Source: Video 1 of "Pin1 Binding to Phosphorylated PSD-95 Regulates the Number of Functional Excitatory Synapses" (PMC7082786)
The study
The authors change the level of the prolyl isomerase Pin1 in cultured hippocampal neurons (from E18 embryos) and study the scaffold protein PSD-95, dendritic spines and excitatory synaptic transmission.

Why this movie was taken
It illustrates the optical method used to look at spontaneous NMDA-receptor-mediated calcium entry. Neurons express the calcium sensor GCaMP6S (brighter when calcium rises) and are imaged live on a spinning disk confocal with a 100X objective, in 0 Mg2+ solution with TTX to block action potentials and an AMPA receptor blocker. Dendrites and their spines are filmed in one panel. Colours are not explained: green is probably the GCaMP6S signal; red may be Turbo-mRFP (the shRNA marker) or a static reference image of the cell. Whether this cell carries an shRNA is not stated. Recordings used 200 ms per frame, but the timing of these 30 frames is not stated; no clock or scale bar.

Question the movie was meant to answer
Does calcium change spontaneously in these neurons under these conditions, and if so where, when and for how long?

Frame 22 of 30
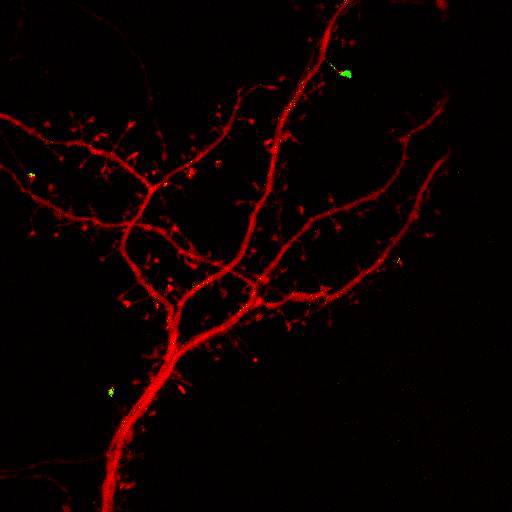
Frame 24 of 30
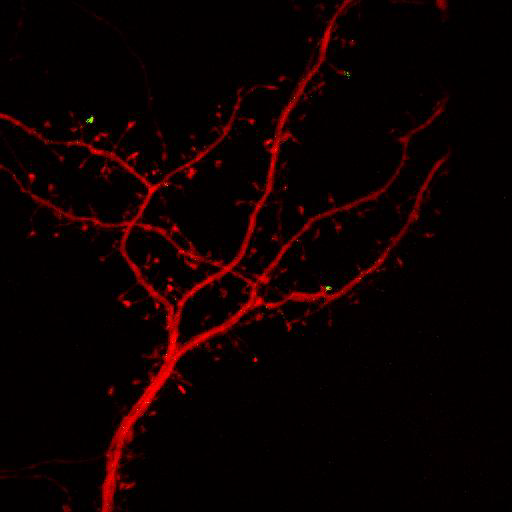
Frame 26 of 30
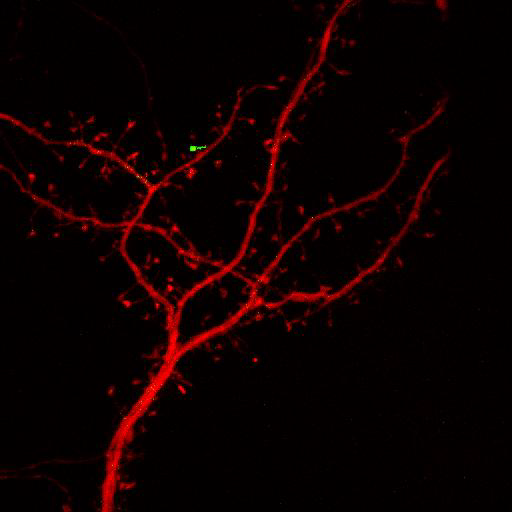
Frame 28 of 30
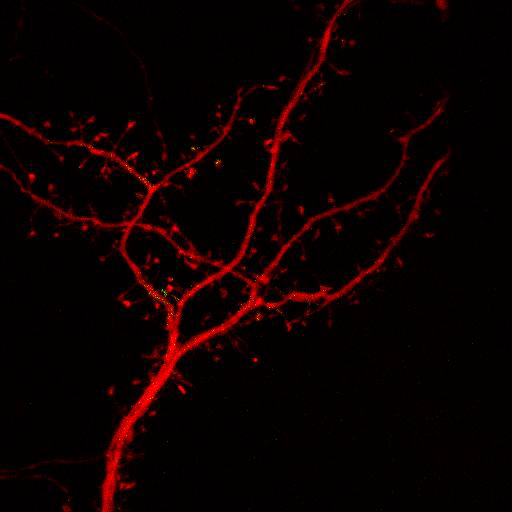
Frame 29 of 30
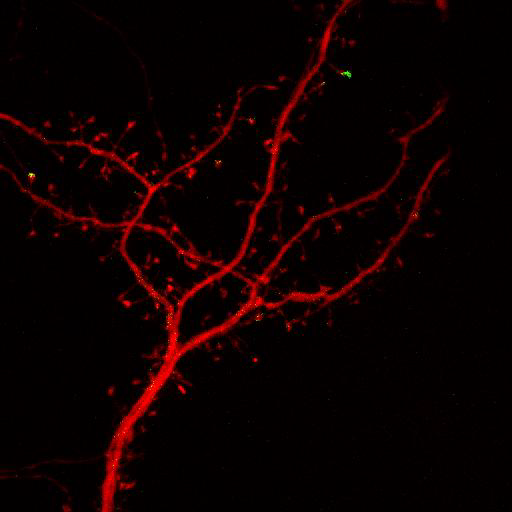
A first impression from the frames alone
The same group of separated heads may become active together twice. Seen: the long spine and the outer crossing-dendrite head start within a frame of each other in 21-22 and again in 29. The notes treat this as two coincidences in one pair. The close-ups suggest two weaker heads follow the same pattern. The small distal inner-arm head glows in 21 and again in 28-29. The head across the inner arm has specks in 22 and lights in 28-29. Dendrite between these sites stays dark. Established: with TTX, miniature release should be largely independent between terminals. Inference: a repeated group would need a shared influence, such as one axon with spontaneous calcium rises, locally released glutamate from glia, or a slow change in drive. Chance is a serious alternative: there are few frames, many possible pairs, and the group was picked after viewing. The long spine's event in frames 6-8 lacked these partners.

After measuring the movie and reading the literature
Paired spine flashes cannot be told from chance
Two widely separated dendritic spines flash with calcium at nearly the same moments twice, but the two extra members claimed for the group are each clearly active only once, and so many spines flash in this short film that a repeated pair somewhere is unremarkable.

The question is whether four separated spine heads lit together twice, as if driven by one source, while action potentials and AMPA receptors were blocked. What drives them cannot be tested here: there is no axon label, no blocker and no second movie.

What is seen. Two of the four heads are clearly active in both episodes. The long spine brightens in frames 21-24 and 29-30, the outer crossing head in 20-22 and 29-30. The outer head leads by a frame the first time; both start in frame 29 the second time. The other two heads are each clear once. The inner-arm head rises in frame 21, but in 28-29 stays within its range elsewhere. The head across is clear in 28-29, while frame 22 exceeds its other frames only barely (12.4 against 11.1). Three disc sizes give the same split. In no episode are all four clear.

Is the pair more than chance? After circular shifts, the named pair coincides twice in 9-13% of shuffles, and some pair does so in 36% or more. Total coincidences match shuffled data at three thresholds. Some measurements lean the other way. Across 200 spots, the chosen windows hold more repeated heads than expected (P 0.011 and 0.044 at two of four thresholds), but not after allowing for window choice (0.54 and 0.99). The quartet ranks 12 of 4,845 by correlation, though shuffled data nearly always contain a better one. Accepting both weak heads as members would make the group extreme (0 of 600), but those members were picked after viewing. The test for a pair is also weak: perfect sharing of two events gives only P 0.067. So a link between the two bright heads is not excluded; it is simply not shown.

Explanation. I put chance overlap of independent NMDA-receptor miniature events at about 86%. The long spine's first event coincides with three other heads that do not rejoin it, which fits changing partners. One shared axon (6%) is possible, but spontaneous bouton calcium rises are reported as rare and not driving spontaneous release (PMC10842353). Glial glutamate (3%) fits poorly, because few of the 78 spots between the pair light up (1 and 4).

Source paper and literature. Figures 6 and 7 show this assay and report single-spine amplitude and frequency; I found no coincidence analysis. The nearest paper opened, PMC5148599, finds spontaneous events non-Poisson, so structure in time is known. A repeated distant group would be the new part, and it is not established. A raw 3-minute recording would decide it.

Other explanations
(1) One axon contacting the bright pair, with calcium rises in the axon: about 0.06. For: two near-coincidences; the weak pair test cannot exclude it. Against: order changes, 1 of 3 long-spine events lacks the partner; PMC10842353 reports spontaneous bouton calcium transients as rare (about 0.01-0.05 per ROI per minute) and not significantly driving spontaneous release. Untested: no axon is visible. (2) Glutamate from glia: about 0.03. For: slow NMDAR currents attributed to astrocytes are described in slices (abstracts only). Against: the bright heads are 329 px apart and only 1 of 78 spots between them reaches 20 in the first episode and 4 of 78 in the second. Untested. (3) Slow change in overall drive: about 0.04. Against: no excess of total coincidences. (4) Artefact making the bright pair: about 0.01; no common rise or duplicated frame. Display flooring or compression may contribute to the weak heads; this is inference from the blocky close-ups, and small real calcium signals are not excluded.

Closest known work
Nearest: PMC5148599 (opened), single-synapse NMDAR calcium events in hippocampal culture with GCaMP6f-PSD95; it finds spontaneous event counts non-Poisson and cites earlier work that events are not independent at the population or single-synapse level. Same signal; the passages read do not test repeated groups across distant spines. What would be left as new is only such a group, and this movie does not establish it. PMC6541874 (opened): single-spine miniature NMDAR transients, variability judged mostly stochastic; no coincidence test in the passages read. PMC9371948 (opened): same assay, amplitude and frequency. PMC11239177 (opened): co-active neighbouring synapses in vivo, local rather than distant. PMC10842353 (opened): bouton calcium transients do not drive spontaneous release. PMC7669988 (opened): optical minis, no coincidence passage. PMC5637115 (not opened): astrocyte glutamate and slow NMDAR currents in slices.

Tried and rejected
Repeated frames: none identical. Whole-field flash: no common rise. Exact-frame repeated pairs: none at three thresholds. Four-head correlation: rank 12 of 4,845, yet below the best quartet in 99% of shuffles. Shared-epoch size: 3 vs 2.08, P 0.13; implanted groups of 6 and 8 are detected. All-spot window counts: nominally high at thresholds 12 and 15, not after correction; two of the six spots at threshold 12, (143,179) and (34,197), lie on or beside shafts. Different disc sizes with local ring subtraction: same split between clear and marginal events. My first draft said heads between the pair stay dark; the count (1 and 4 of 78) narrows that to mostly dark.

